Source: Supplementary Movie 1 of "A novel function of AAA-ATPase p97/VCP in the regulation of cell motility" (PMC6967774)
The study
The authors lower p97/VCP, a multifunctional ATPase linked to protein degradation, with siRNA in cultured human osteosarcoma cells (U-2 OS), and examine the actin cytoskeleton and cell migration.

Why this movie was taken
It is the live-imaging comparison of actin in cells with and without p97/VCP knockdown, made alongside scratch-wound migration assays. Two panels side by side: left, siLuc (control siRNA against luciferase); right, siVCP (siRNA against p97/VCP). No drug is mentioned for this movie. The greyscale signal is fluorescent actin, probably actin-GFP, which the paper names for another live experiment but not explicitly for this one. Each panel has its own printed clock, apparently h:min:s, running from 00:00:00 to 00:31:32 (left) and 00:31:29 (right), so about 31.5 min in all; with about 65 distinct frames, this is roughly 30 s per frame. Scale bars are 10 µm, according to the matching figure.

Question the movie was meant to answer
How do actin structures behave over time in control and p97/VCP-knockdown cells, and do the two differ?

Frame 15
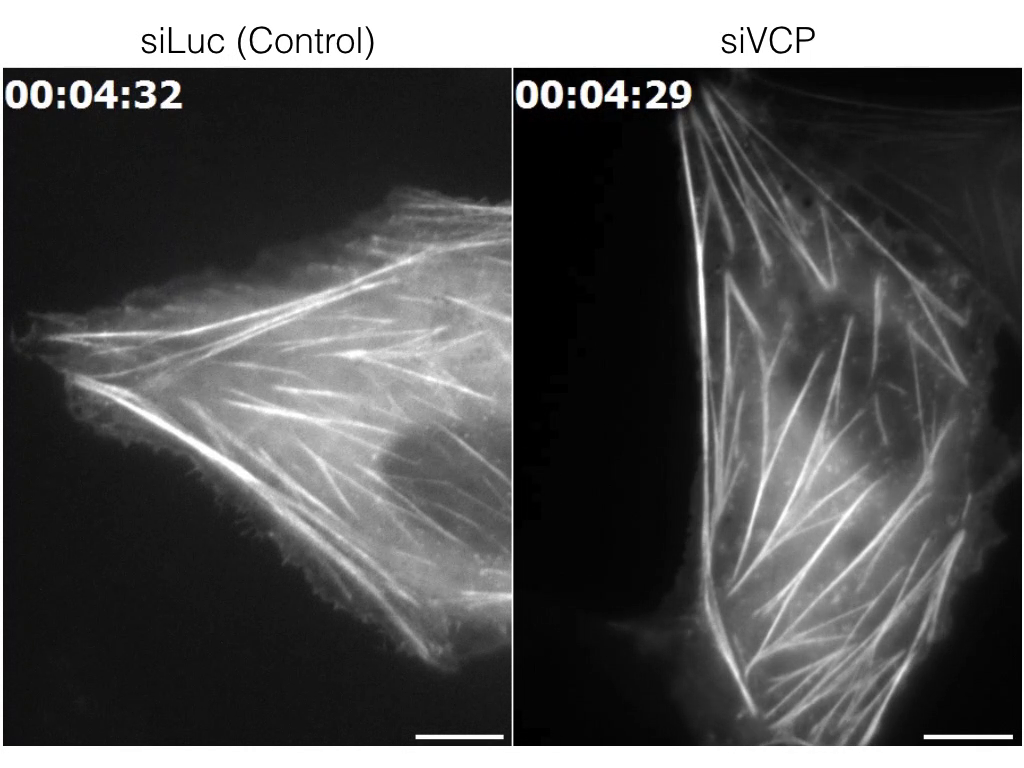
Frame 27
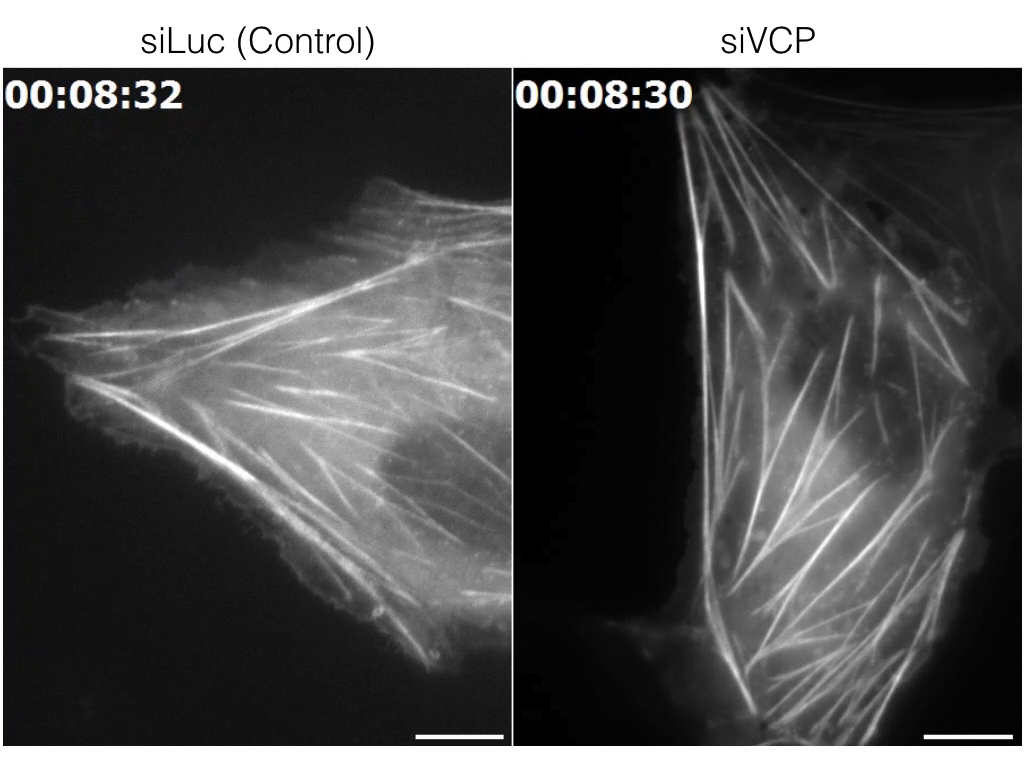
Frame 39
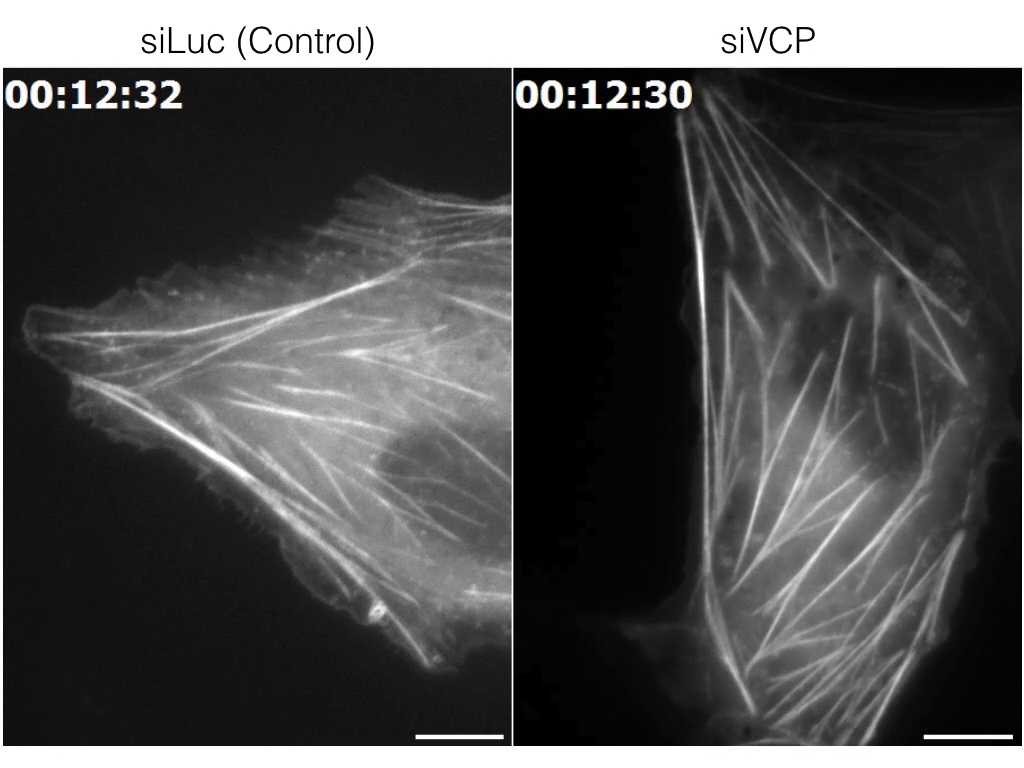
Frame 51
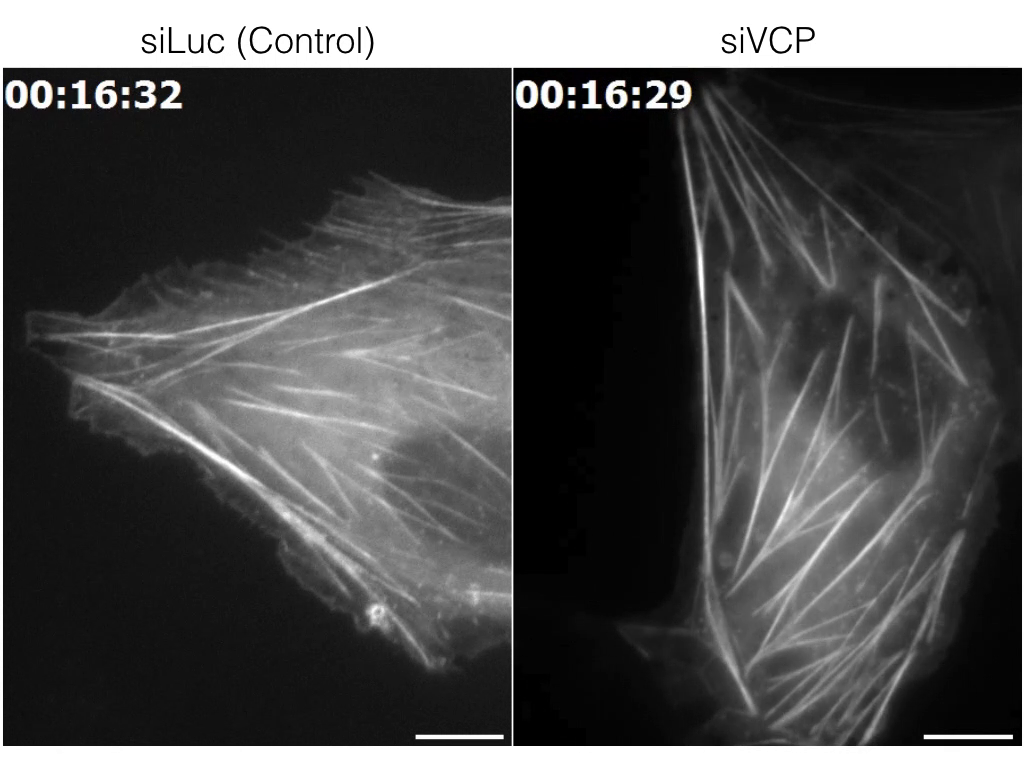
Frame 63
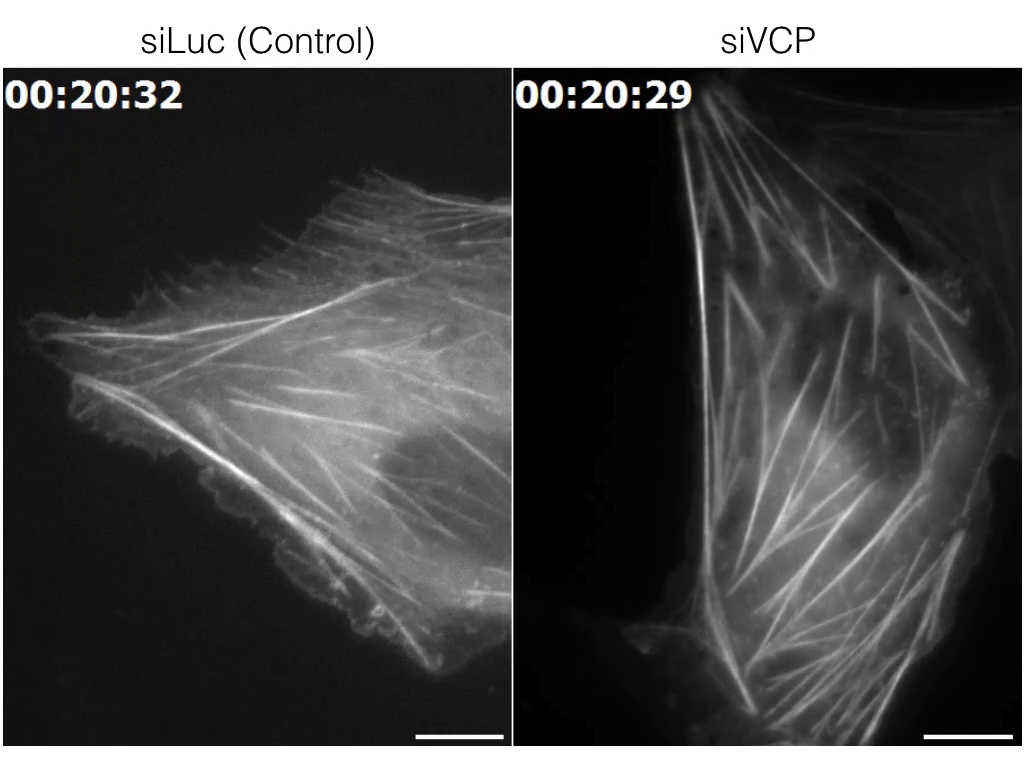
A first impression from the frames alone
The upper cable dissolves while the lamella beside it converts into a parallel comb of oblique actin spikes. Seen: the cable loses its link to the wide end between frames 15 and 27, gathers into one straighter strand by frame 51, then fades toward a trace. Over the same period the ruffled lamella outside it gains ridges and puncta (about frame 39), a comb of spikes (about frame 51), and a denser comb by frame 75. Frame 87 shows the membrane drawn back between longer, curved spikes. The loss of the link starts before the comb is clear. Known: contractile arcs and bundles are fed by lamellar actin, and retraction leaves adhesion-held fibres. Inference: one actin and adhesion system may be switching state, from a tensed edge-parallel cable to edge-crossing bundles, either because released tension frees the lamella to reorganise or because actin is redistributed. The background does not predict this local exchange between two architectures.

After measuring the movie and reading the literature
Edge spikes spread as a neighbouring cable fades
Along one edge of one normal cancer cell, a blurred, ruffling rim came to show slanted actin spikes while the thick actin cable beside it lost its connection at one end, merged, slid inward and partly faded, with most of the fading coming after the spikes; whether one change causes the other is untested.

What could not be tested comes first. There is one event, on one of two flanks of one control cell, with no other movie, z-stack, adhesion or myosin marker, or cut cable. Cause is therefore untested.

What is seen: the upper flank begins with an edge-parallel cable and a hazy lamella outside it, and ends crossed by slanted bundles with much of the cable gone. The cable does not simply dissolve. Its link at the wide end falls from contrast 56 to 16 by 8 minutes; two strands zip together, brighten, bow inward by 2-4 um from about 15-18 minutes and fade from the wide end. At 4 of 13 positions it never falls below half its starting contrast.

The order is mixed. Spikes come before half-loss of the main cable at 7 of 9 positions where both can be timed, by a median of about 12 minutes; at 2 of 9, confused by strand merging, the cable reads first by half a minute. Loss of the main cable thus did not start the comb here. But the link is half-lost at 5.5-8 minutes, together with the first spikes and before those farther toward the tip. The first reader's statement that link loss precedes a clear comb holds for much of the flank, and release at the link remains possible. Positions overlap, so the lag is descriptive.

Several measurements weaken the reading. The upper edge starts blurred and sharpens fourfold, but the lower edge also sharpens up to twofold, late, and nucleus-region detail halves. Interior fibre widths stay flat, so gross defocus is unlikely, but a small focus shift plus settling of a raised lamella could reveal spikes as well as make them. Absolute comb peaks reach 8 by 8 minutes and then stay flat, and ridge energy falls after frame 39, against a simple transfer of actin from cable to comb. The tip-side edge sharpens early, so there is no single wave.

For comparison, the lower flank keeps its cable and shows 0-1 spikes; the knockdown cell's cable persists, with no comb by eye; the other control cell, in Supp. Fig. 3, shows no evident exchange.

The paper's Fig. 3D yellow inset displays this very region but does not describe it. The nearest work is U2OS bundle fusion and tension-dependent disassembly and the circular-to-radial actin change in confined fibroblasts. What is left is the local order of one exchange: a new case of a known kind.

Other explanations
(a) Spikes already present and coming into focus (about 30% as main cause; likely contributor). For: initial blur, fourfold upper-edge sharpening, twofold lower-edge sharpening, nucleus-region fibre widening. Against: interior fibre widths flat; upper edge sharpens earlier and more than the lower; edge and ridges move. Widefield cannot separate a local height change from assembly. 
(b) Release of tension when the link is lost frees the lamella (about 25%). For: link half-lost at 5.5-8 min, before the comb at x=280-340. Against: comb at x=352-424 is simultaneous or earlier; fused cable is brightest at 10-15 min; no tension was measured. As a consequence of main cable loss: under 5%. 
(c) Retraction leaving retraction fibres (about 20%, left-middle part only). For: edge retracts about 2 um at x=273. Against: edge advances about 2 um at x=382-409 where the comb is earliest. 
(d) Bleaching, phototoxicity or display scaling (about 10%). For: saturation and dimming. Against: bowing, zipping and reorientation are geometric; the lower flank differs. Phototoxicity not excluded. 
(e) Coincidence of ordinary bundle fusion/inward flow with an ordinary ruffle-to-spike change (about 45%; compatible with the best explanation): one event cannot show coupling. (Percentages overlap.)

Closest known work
Nearest: PMC4714978 (opened), U2OS: arcs fuse during centripetal flow, untensed fibres are dismantled with cofilin. Same: strand fusion, inward movement, loss of fibres. Differs: there fused edge-parallel bundles mature and edge-crossing fibres vanish; here an edge-parallel cable fades and edge-crossing bundles gain. 
Nearest for the change of pattern: PMC6432717 (opened): circular actin succeeded over about 3 h by radial fibres in confined fibroblasts while circumferential bundles move inward. Differs: whole cell, hours; here one flank, tens of minutes. 
Also opened: PMC3718327 (review; arcs lost before dorsal fibres under myosin/ROCK inhibition; filopodial actin reused; migrating U2OS said to lack evident filopodia), PMC2535565 (nascent adhesions, ruffling, lamella advance), PMC4167701 (filopodia adhesions joined to circumferential fibres), PMC7296148 (lateral drift and fusion of bundles), PMC4766498 (ROCK inhibition and edge states). 
Left as new: only the local order and lengthwise spread of this one exchange. Not reported in the passages read; papers were read by passage, not whole.

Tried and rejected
Fixed-line cable contrast: rejected as a measure of dissolution because the cable moves up to 4 um; replaced by tracked contrast. High-frequency energy as a comb measure: peaks near frame 51, then falls; not monotonic. Absolute-prominence comb peaks: 8 by 8 min and flat after, which goes against a steadily denser comb. One clean edge-sharpening wave: rejected, tip side sharpens at 2-5 min. Complete absence of focus change: not supported, nucleus-region detail halves and the lower edge sharpens late. Main-cable loss as trigger of the comb: rejected on order at 7 of 9 positions. Width fit of the upper-right edge fibre: unstable, not used. No comb count was made for the siVCP cell; that comparison is by eye.

